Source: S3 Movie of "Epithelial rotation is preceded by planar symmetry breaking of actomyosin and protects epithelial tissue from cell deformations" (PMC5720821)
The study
Drosophila egg chambers are wrapped in a single layer of follicle cells that, at certain stages, migrates around the anterior-posterior axis along the surrounding basement membrane. The authors use fast confocal imaging of cultured egg chambers to ask what non-muscle myosin II does during this rotation, and whether the atypical cadherin Fat2 matters for it.

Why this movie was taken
It is the control for the fast-rotation phase, a stage 7 egg chamber without fat2 mutation, to set beside younger controls and fat2 mutants. The view is the basal surface of the follicle cells, anterior to the left. Green is MRLC::GFP, the myosin II regulatory light chain, expressed in flies lacking the endogenous protein (sqhAX3). Red is a membrane dye (CellMask Deep Red) marking cell outlines. Single panel; one frame every 6 s, clock (min:s) from 00:00 to 02:54. Scale bar 5 µm.

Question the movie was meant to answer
How is myosin II distributed at the basal surface of follicle cells at this stage, and how, if at all, does its signal move over time relative to the cells and the egg chamber axis?

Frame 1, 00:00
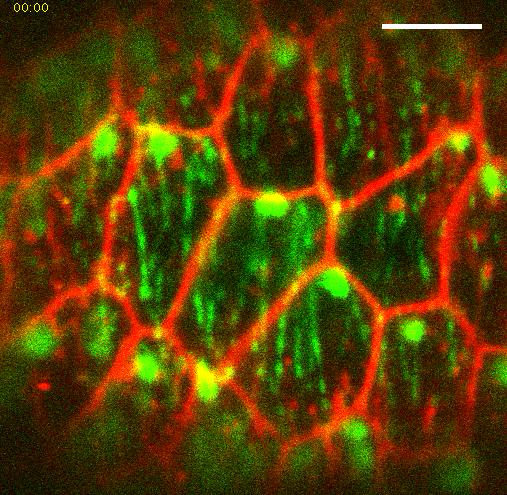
The follicle epithelium crawls on its own basement membrane, and this view catches the surface where it grips. In other work on egg chambers, each cell carries parallel actin bundles at its base, anchored through integrins and aligned around the circumference, with protrusions at the leading edge. Fat2, at the trailing edge, helps neighbours agree on direction (PMC9576270). Myosin II can slide actin filaments and tension these bundles, so the movie asks where it sits basally and whether it moves in a consistent direction as the tissue rotates.

At this moment the basal cortex is already planar polarised. MRLC::GFP forms broken streaks and dots running perpendicular to the anterior-posterior axis, as expected for myosin loaded discontinuously along circumferential bundles. Many cells also hold one compact, very bright MRLC accumulation, about 1–2 µm across, mostly just inside the same circumferential end of the cell. That shared placement suggests tissue-wide polarity, but whether this end leads or trails cannot be told from a still. These bodies may be contractile assemblies or aggregates of the tagged protein. Membrane outlines show a closed sheet of irregular polygons; toward the field's margins the chamber curves away, so weak streaks there need not mean less myosin.

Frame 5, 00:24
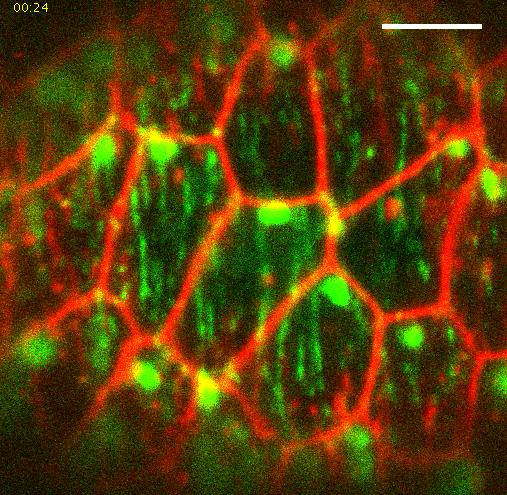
The follicle cells advance together around the chamber. Over 24 s, most outlines and bright MRLC::GFP bodies shift the same way, roughly perpendicular to the anterior-posterior axis, by about 0.3–0.5 µm. That is near 1 µm/min, plausible for fast rotation, though brief and without a basement-membrane landmark to exclude drift. If it holds, the bright bodies sit at each cell's trailing end, the side my first note left open. They travel with their cells, so they look like a stable rear specialisation or aggregate.

The finer myosin behaves differently. Some streak ends, and one isolated dot, barely move while their cells' borders advance, so relative to the cell they slip rearward. They may be on bundles held by matrix adhesions, or flowing backward with actin. Streaks also remodel: one fades in the central cell. At a neighbour's rear corner, MRLC signal overlapping the membrane steadily enlarges, perhaps new recruitment there or material rising into focus.

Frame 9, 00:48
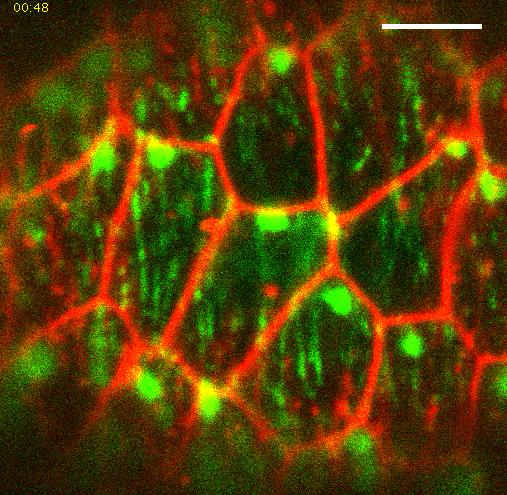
The follicle cells keep advancing the same way, so directed rotation is now a stronger reading than a momentary shift. Most borders and rear MRLC::GFP bodies move another 0.2–0.45 µm in 24 s. Two bodies near the posterior margin barely move while another there keeps pace, so the sheet does not simply drift as a rigid block. In most cells the bodies keep their shape and stay against the trailing border; in the cell ahead of the central one, the body advances about 0.4 µm while its rear border advances about 0.2 µm, so it is edging forward inside the cell.

The fine myosin turns over faster. In the cell with the brightest paired streaks, these shorten and break up while staying nearly in place as the cell's borders advance, again slipping rearward relative to the cell. In another cell a second dot appears about 1 µm from the isolated one, and the two join into a short oblique streak, probably by local recruitment along a shared actin bundle. The central cell's rear gains a diffuse MRLC haze, perhaps from recruitment or rearward flow, though a slight focus change could contribute.

The rear-corner accumulation stops enlarging, so sustained recruitment there looks less likely. A membrane bulge projects from the central cell's side border, possibly a tubule or small protrusion.

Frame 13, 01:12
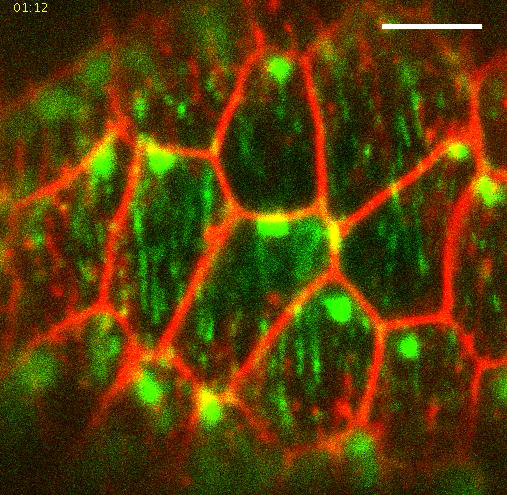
The follicle cells keep crawling in the same circumferential direction but rather more slowly than at the start, near 0.6–0.65 µm/min: most rear borders and their compact MRLC::GFP bodies advance about 0.2–0.4 µm in 24 s, generally less on the posterior side. Most bodies stay with the trailing border and hardly change shape, so they behave as stable passengers rather than a pulse of contraction.

Fine myosin continues to turn over. The oblique streak collapses to a dot within about 6 s, and that dot then stays put while its cell's leading border moves on ahead of it, so lasting assembly there looks less likely. In the cell with paired streaks, pieces fade while others brighten, with little net advance. Not every streak slips: one beside a side border in the neighbouring cell appears to travel partly with its cell. This mixture suggests differing coupling to matrix-anchored actin.

The central cell's rear haze persists, now as broad stripes near one corner, favouring local myosin enrichment. Its side-border bulge shortens into the membrane, consistent with a retracting protrusion or tubule.

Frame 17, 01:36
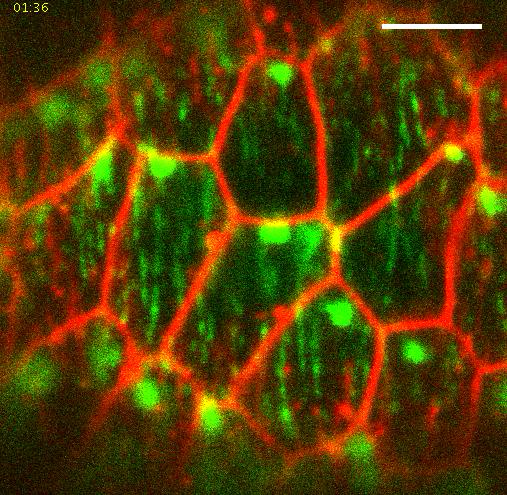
The follicle cells keep rotating in the same direction at about 0.6 µm/min, hardly changed from the previous 24 s: in most cells the rear border and its compact MRLC::GFP body advance together by about 0.2–0.35 µm. The bodies again change little in shape, so this advance comes with no visible pulse in them.

In the central cell, the rear-corner haze gathers into a brighter wedge beside the compact body, narrowing forward into a streak. Local recruitment or convergence of myosin on bundles ending at this corner could produce this; whether the wedge will become a second compact body is open. In the next cell ahead, scattered MRLC dots near the side border link into a longer circumferential streak, while the nearby paired streaks barely advance, again suggesting that some myosin is held back by matrix-anchored actin.

On the border between these two cells, a separate membrane spot joins the junction within about 6 s as a bulge, probably a retracting protrusion or a docking vesicle.

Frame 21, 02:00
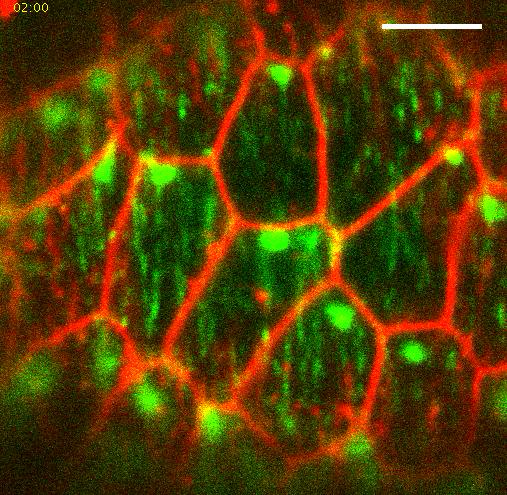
The follicle cells are still rotating, but the sheet clearly slows: borders advance mostly 0.1–0.2 µm in 24 s, about 0.4 µm/min, roughly half the opening pace. The compact MRLC::GFP bodies of the central cell and its anterior neighbour do not slow with them; they advance about 0.4 µm and pull away from their rear borders by about 0.2 µm. These bodies are therefore not fixed to the rear membrane, and may be drawn forward on actin or be loosely held cytoplasmic assemblies. Elsewhere they move from almost nothing to about 0.4 µm.

In the central cell, the rear-corner wedge stays bright until 01:54, then dims to a mottled patch and loses much of its forward streak. It is not yet maturing into a second compact body, so local myosin assembly there looks transient, probably because myosin dissociates or leaves the focal plane.

Fine myosin keeps remodelling. In the cell ahead, the linked streaks break into fainter dots. In the anterior neighbour, streaks hold almost still while the rear border advances, again slipping rearward relative to the cell.

The membrane spot leaves the border again, moving more than 1 µm into the central cell. That argues against simple retraction or stable docking and favours a mobile vesicle, or a protrusion whose neck lies out of plane.

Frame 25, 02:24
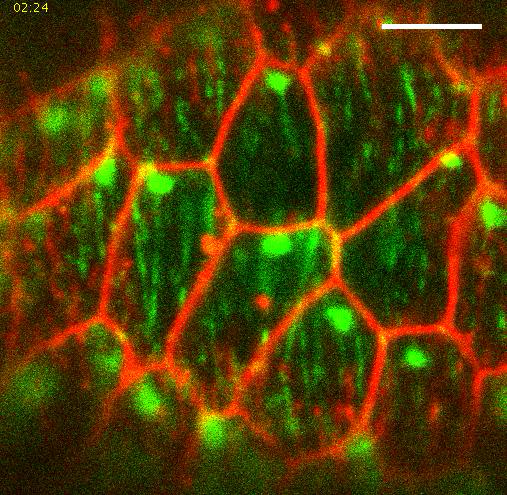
The follicle cells keep rotating the same way at a slow 0.4 µm/min, and neighbours advance unequally. The central cell's rear border and compact MRLC::GFP body move only about 0.2 µm. In its anterior neighbour the border moves about 0.3 µm and the body nearly 0.5 µm, so this body edges further from the membrane: it belongs to the rear region but is probably not rigidly tied to the border. In the cell ahead, border and body advance only about 0.1 µm.

Fine myosin partly rearranges. The central cell's mottled corner patch draws out again into a forward-pointing streak, though its total MRLC signal keeps falling, so this looks more like remaining myosin lining up on bundles than fresh loading. In a posterior cell, dots link into a streak nearly 2 µm long with little net advance. The anterior neighbour's long streaks also largely hold position as its rear approaches.

Near that neighbour's rear, its border with the central cell thickens, peaks and rounds into a membrane bulb, probably a protrusion or forming endocytic invagination. The membrane spot inside the central cell stays free of the border and drifts forward, favouring a vesicle.

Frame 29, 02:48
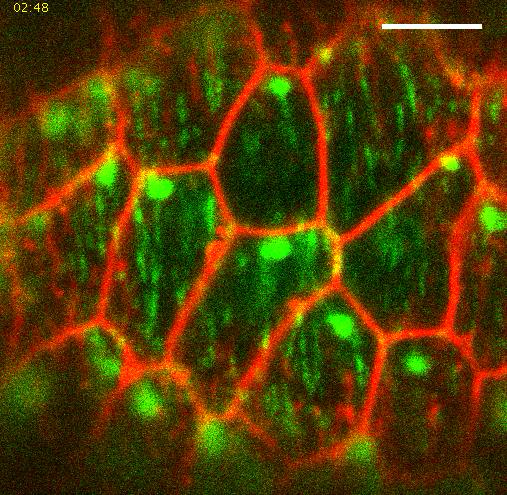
The follicle cells are still rotating in the same direction, now at about 0.35 µm/min: borders advance only 0.02–0.2 µm in 24 s, while several rear MRLC::GFP bodies cover 0.2–0.4 µm and so gain further on their rear borders. A body posterior to the cell ahead of the central cell advances by about 0.3 µm, slightly more than the central cell's, so the posterior lag I described is not uniform. The bodies still keep their shape.

Fine myosin keeps redistributing. In the anterior neighbour, a streak beside the side border brightens and stays bright over several frames, probably through local recruitment. In the cell ahead, dots near its posterior border link into a streak that then shortens, while the central cell's corner streak retracts to a blurred patch as its signal declines, consistent with a slow loss of myosin there.

The membrane spot in the central cell crosses 1.5–2 µm in 18 s, faster than the sheet moves, and joins the border with the cell ahead as a bulge. That suits a transported vesicle docking, though a protrusion is possible. The anterior neighbour's bulb rounds up to about 0.9 µm and at 02:42 lies almost free of its border, then within 6 s is continuous with it again as a low bulge. A budding vesicle that fails to leave, or a protrusion whose neck briefly leaves focus, would both fit.

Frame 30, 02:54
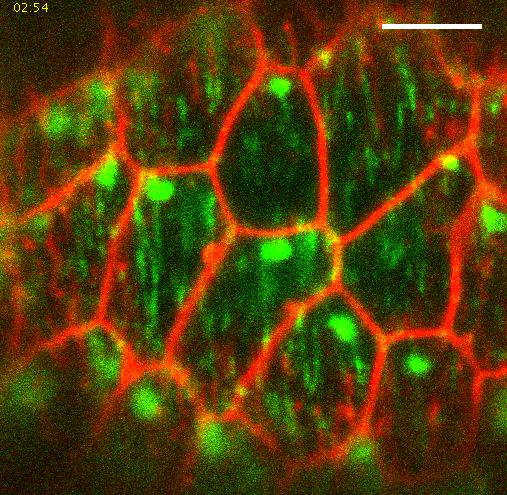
The follicle cells have nearly stopped gaining ground in the last 6 s: the compact MRLC::GFP bodies in the central cell, its anterior neighbour and the cell ahead each advance about 0.1 µm, while the borders and most other bodies move by less than 0.1 µm. Over so short a time that is compatible with continued slow rotation but cannot measure it. The bodies keep their shape. Fine streaks hardly change, and the central cell's corner patch persists, so this interval adds little about myosin turnover.

Membrane remodelling is faster. Where the anterior neighbour meets the central cell, the thickened border rounds into a bulb projecting into the neighbour, and the small spot beside it disappears, perhaps by merging. A recurring protrusion or renewed endocytic budding are both possible. The spot that joined the border ahead remains there as a bulge, compatible with docking.

Across the movie, myosin appears as rear bodies that persist but creep forward from the border, plus short-lived circumferential streaks that often lag their moving cells. Without a basement-membrane marker, matrix anchorage remains an inference.

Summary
Follicle cells rotate by crawling together along the basement membrane. In other work, each cell's base carries circumferential actin bundles attached through integrins. From 00:00 to 02:54 this sheet advances in one direction, perpendicular to the anterior-posterior axis, and stays closed. It slows steadily, from about 0.9 µm/min at first to about 0.35 µm/min by the end; fluctuating rotation, imaging damage or stage drift could contribute. The central cell's compact MRLC::GFP body travels about 2.3 µm and its rear border about 2.0 µm. The pace varies between cells; posterior borders start slower, and posterior bodies cover about 1–2 µm overall.

Basal myosin takes two forms. Compact bodies lie in the rear of most cells and persist throughout. Fine streaks run circumferentially, brightening, breaking up and relinking over seconds to tens of seconds. Many stay nearly in place as the cell moves past, probably because their actin is held by matrix adhesions. The central cell's rear corner gains myosin from 00:24, peaks near 01:50 and then loses it. Membrane bulges and spots also form and move.

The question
This movie answers the question partly. Myosin distribution is clear, and 00:00, 01:36 and 02:54 show it well: fine MRLC::GFP streaks perpendicular to the anterior-posterior axis, plus a compact body in the rear of most cells. Across 00:00–02:54 the bodies move circumferentially with the rotating cells. In most cells the fine signal advances less than the outlines, so relative to its cell it slips rearward, against the direction of rotation. The slip is strongest in posterior cells, where fine myosin advances about 0.1–0.2 µm/min while the cells advance about 0.5; one dot there stays within about 0.2 µm for the whole movie as its cell's leading border advances roughly 1.6 µm. It is weakest in the central cell, whose hazy signal moves nearly with it. In other work on these cells, treadmilling myosin-bearing bundles add adhesions at the front that stay fixed on the matrix until the rear arrives (PMC8610420), which would give this relative slip. Without a matrix landmark, I cannot separate that from active rearward flow, and rapid streak turnover limits tracking. The movie alone cannot test Fat2's role or what myosin does for rotation.

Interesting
1. Rear bodies edge forward from the rear border. In the central cell and its anterior neighbour the gap widens by about 0.4–0.5 µm, nearly all after 01:36 as the borders slow; in the cell ahead it widens by about 1.1 µm, starting from 00:00. They may be cytoplasmic aggregates or contractile assemblies. In the study's companion movies, a static fat2 chamber lacks such rounded rear bodies and latrunculin-treated cells hold irregular ones away from a common end, so their form and placement probably depend on polarity and actin. Confidence: high for the movement, low for identity. Test with FRAP, endogenously tagged myosin and phospho-MRLC staining.

2. Myosin enriches once, slowly, at the central cell's rear corner: MRLC signal rises by about two-thirds from 00:24 to about 01:50, then falls most of the way back by 02:54, while another region of the same cell stays flat. Bundles ending there may load and release myosin over about two minutes. Confidence: moderate, as local focus could contribute and this is one cell. Test with longer z-stacks, an F-actin marker and Rho-kinase inhibition.

3. Membrane spots leave and join side borders, and bulges recur there (00:48, 01:36, 02:24, 02:54); one bulb is almost free at 02:42 before rejoining its border. Vesicle traffic or protrusions could be remodelling contacts during crawling. Confidence: moderate for the dynamics, low for mechanism. Test with clathrin, Rab5 and actin markers, and dynamin (shibire) inactivation.

